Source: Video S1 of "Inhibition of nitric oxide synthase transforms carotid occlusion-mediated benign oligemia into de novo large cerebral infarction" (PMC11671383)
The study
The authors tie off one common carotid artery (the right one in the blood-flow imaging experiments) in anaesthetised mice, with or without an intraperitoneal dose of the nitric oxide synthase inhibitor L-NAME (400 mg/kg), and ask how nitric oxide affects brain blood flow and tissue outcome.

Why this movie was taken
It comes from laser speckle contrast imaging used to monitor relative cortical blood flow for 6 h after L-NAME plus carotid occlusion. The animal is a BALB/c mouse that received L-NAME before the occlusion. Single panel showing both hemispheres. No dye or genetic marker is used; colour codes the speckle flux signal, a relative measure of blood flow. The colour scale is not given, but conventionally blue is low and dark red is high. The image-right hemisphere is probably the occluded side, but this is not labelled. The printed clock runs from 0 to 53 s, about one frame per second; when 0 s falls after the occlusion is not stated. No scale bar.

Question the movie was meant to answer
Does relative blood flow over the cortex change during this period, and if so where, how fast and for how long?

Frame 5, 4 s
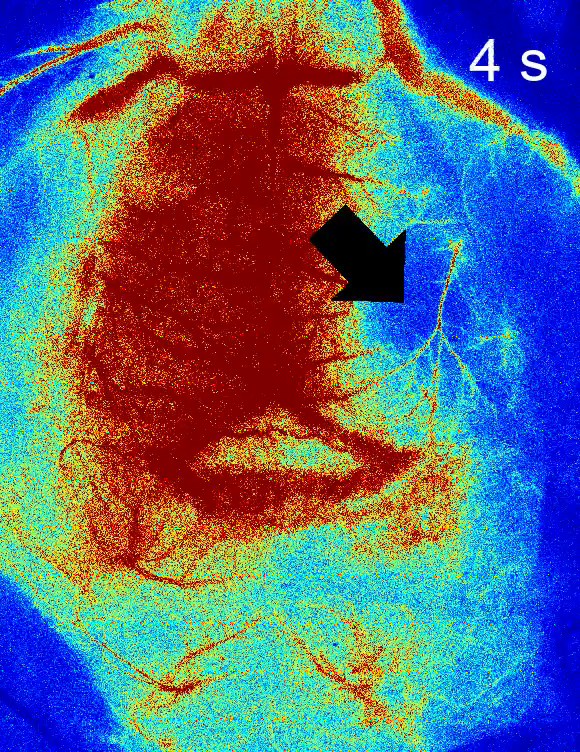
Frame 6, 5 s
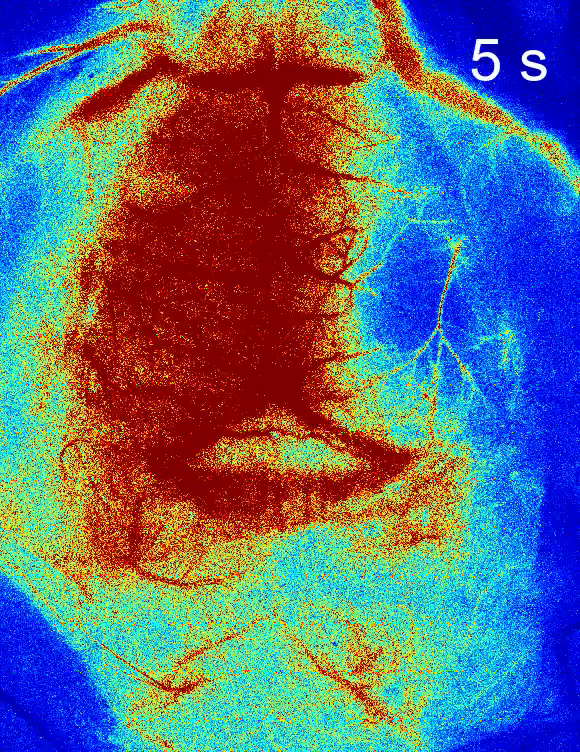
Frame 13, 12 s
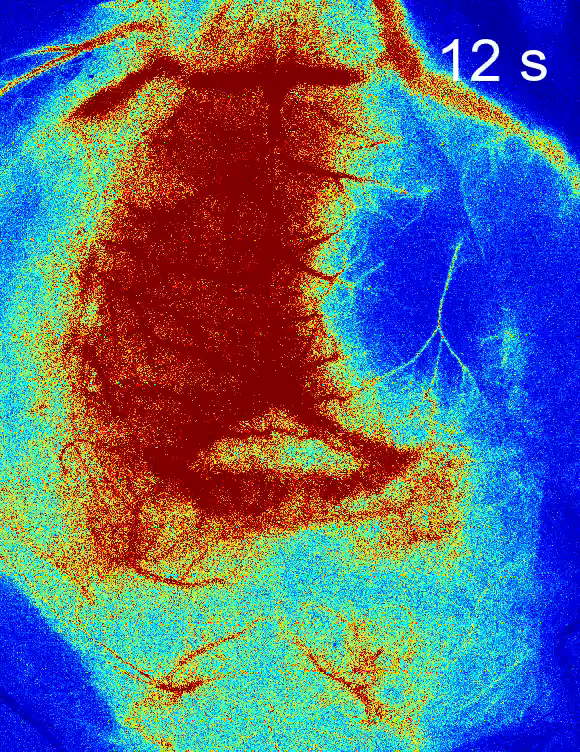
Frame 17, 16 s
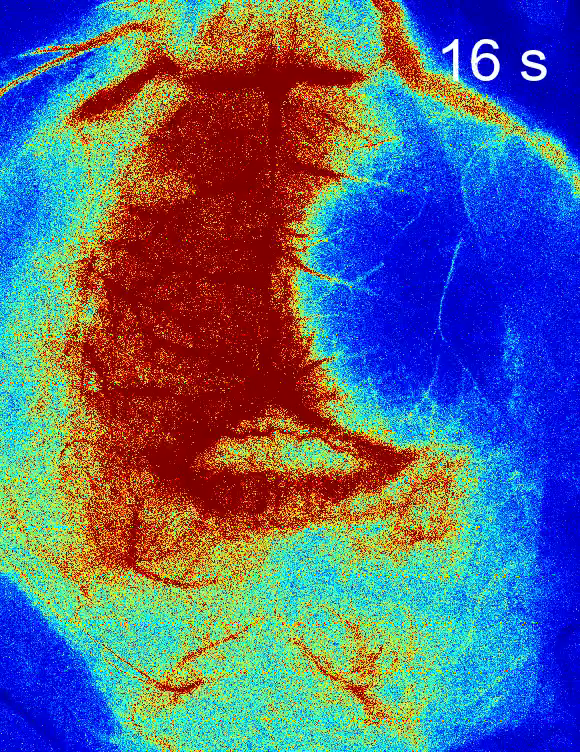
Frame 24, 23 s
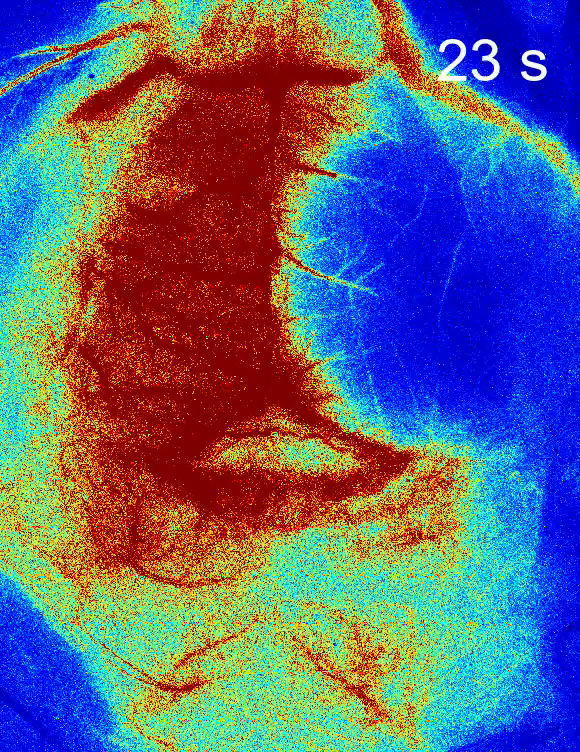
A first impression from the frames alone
Flow loss invades cortex that was well supplied when the clip began. Seen: the midline strip starts near the top of the flux scale, then is consumed by a smooth, near-circular front, while midline branches still carry fast flow into the tissue that has just dimmed. Known: depolarisation waves travel through grey matter regardless of arterial borders. Inference: the insult is carried by the tissue and raises resistance downstream of open branches, so one episode could enlarge the ischaemic territory beyond the area first compromised. The mechanism is not shown, because no potential or potassium was recorded.

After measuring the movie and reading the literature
Blood-flow loss sweeps into well-supplied mouse cortex
In one mouse, four hours after a neck artery was tied and a nitric oxide blocker given, a rounded front of flow loss spread within about half a minute from poorly supplied cortex into well-supplied cortex beside the midline, an event the authors already report and attribute to spreading ischaemia.

Two tests this finding needs cannot be run here: no electrical or potassium recording exists, and there is no movie without L-NAME or with a depolarisation blocker. The cause is therefore inferred.

What is seen is one event in one mouse. About four hours after the right carotid was tied, cortex beside the midline still had flow near the top of the colour scale while cortex lateral to it was poorly supplied. A dark patch in the poorly supplied area grew as a rounded front and took over almost all of the bright strip within about half a minute, ending just short of the midline sinus. Points in the strip fall from 207-250 to 30-71; the opposite hemisphere stays steady.

Arrival time follows distance closely, even with a focus taken only from the earliest pixels (0.93-0.95 with starting flux held constant). Independence from starting flux is not shown: the remaining link to flux ranges from -0.06 to 0.42, and reaches 0.6 late in the clipped strip. Some 79% of the brightest lost pixels were clipped, and a jump at 12-13 s may hide missing frames. The speed of roughly 4-6 mm/min rests on a scale from another mouse.

The first reader's second claim, rising resistance beyond open branches, is weak. Surface vessels seemed to fade seconds after tissue, but in unclipped pixels the local lag is about 1 s in both S1 and S3. Midline branches are relatively spared, yet dim too and may be veins.

A travelling front appears in 2 of 3 flow movies. In S3 it crosses well-supplied cortex of the non-occluded side and then mostly recovers. S2 speaks against generality: its dips are near-synchronous in both hemispheres, the pattern a rat study separates from propagating spreading ischaemia. Across the paper's ten SI mice, medial flow falls to about 32% or less in six, read by eye from Fig. S2.

The paper shows and names this event (Fig. 2A), plots the medial regions (Figs 2D, S2, S4) and attributes it to spreading depolarisation with inverse neurovascular coupling. Its pressure data show no SI-linked change (n=5). Spreading ischaemia under NO deprivation is established. Lasting enlargement at this edge is not supported, since the legend reports medial recovery by 6 h. What remains is a description of timing, and a tentative idea that prior supply governs how much flow returns: partial 0.48 in one mouse, with no effect on recovery time.

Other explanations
(a) Upstream embolus, spasm or arterial failure; about 0.1. For: arteriolar constriction and capillary plugging in the paper; unclipped vessels lag tissue by only about 1 s. Against: nested rings spanning regions of differing starting flux and a front crossing two supply zones. (b) Systemic pressure fall over a fixed supply gradient; about 0.03 for S1. For: arrival correlates with flux in the clipped strip. Against: opposite cortex steady; unclipped caudal, rostral and lateral rings also ordered; heart rate and pressure show no SI-linked change in the paper's n=5 SI mice (other mice, minute sampling). It stays live for S2, whose dips are near-synchronous in both hemispheres. (c) Conducted constriction along vessel walls without depolarisation; about 0.05; not separable without electrodes. (d) Display artefact; about 0.02: clipping delays medial times and the jump distorts speed, but neither makes rings in unclipped tissue.

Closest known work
Nearest: PMC11671383, the source (opened), same animal and event, reported and plotted; what is left is only an arrival-time description of one movie. Outside it, PMC9259535 (opened): propagating flow drop coupled to depolarisation in ischaemic rat cortex, with potassium, DC potential and LASCA, separated from synchronous pressure-led drops; rat, bilateral occlusion, no NOS inhibitor. PMC11772491 (opened): spreading ischaemia from NO deprivation plus raised potassium in rats, infarcts not bounded by vascular territories; haemorrhage setting. PMC11068759 (opened): mouse distal MCA occlusion, ECoG with laser speckle; induced depolarisations, ketamine reduces lesion growth. PMC9012276 (opened): peri-infarct depolarisations and speckle deficits in mice; no front map in passages read. Dreier 1998 (NOS inhibition and spreading ischaemia) seen only as a reference in checks.

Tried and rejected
Hyperaemia ahead of the front: none in unsaturated pixels. Common front in S2: near-synchronous instead. Uniform fade as null: gives one half-time for unclipped pixels, but delays clipped ones. Flux independence: failed to hold with earliest-pixel foci and in the clipped strip. Vessels clearly after tissue: shrank to about 1 s in unclipped pixels in both S1 and S3. Recovery timed by prior flux in S3: not found. Eight searches, open papers only, found no arrival-time-versus-flux map.

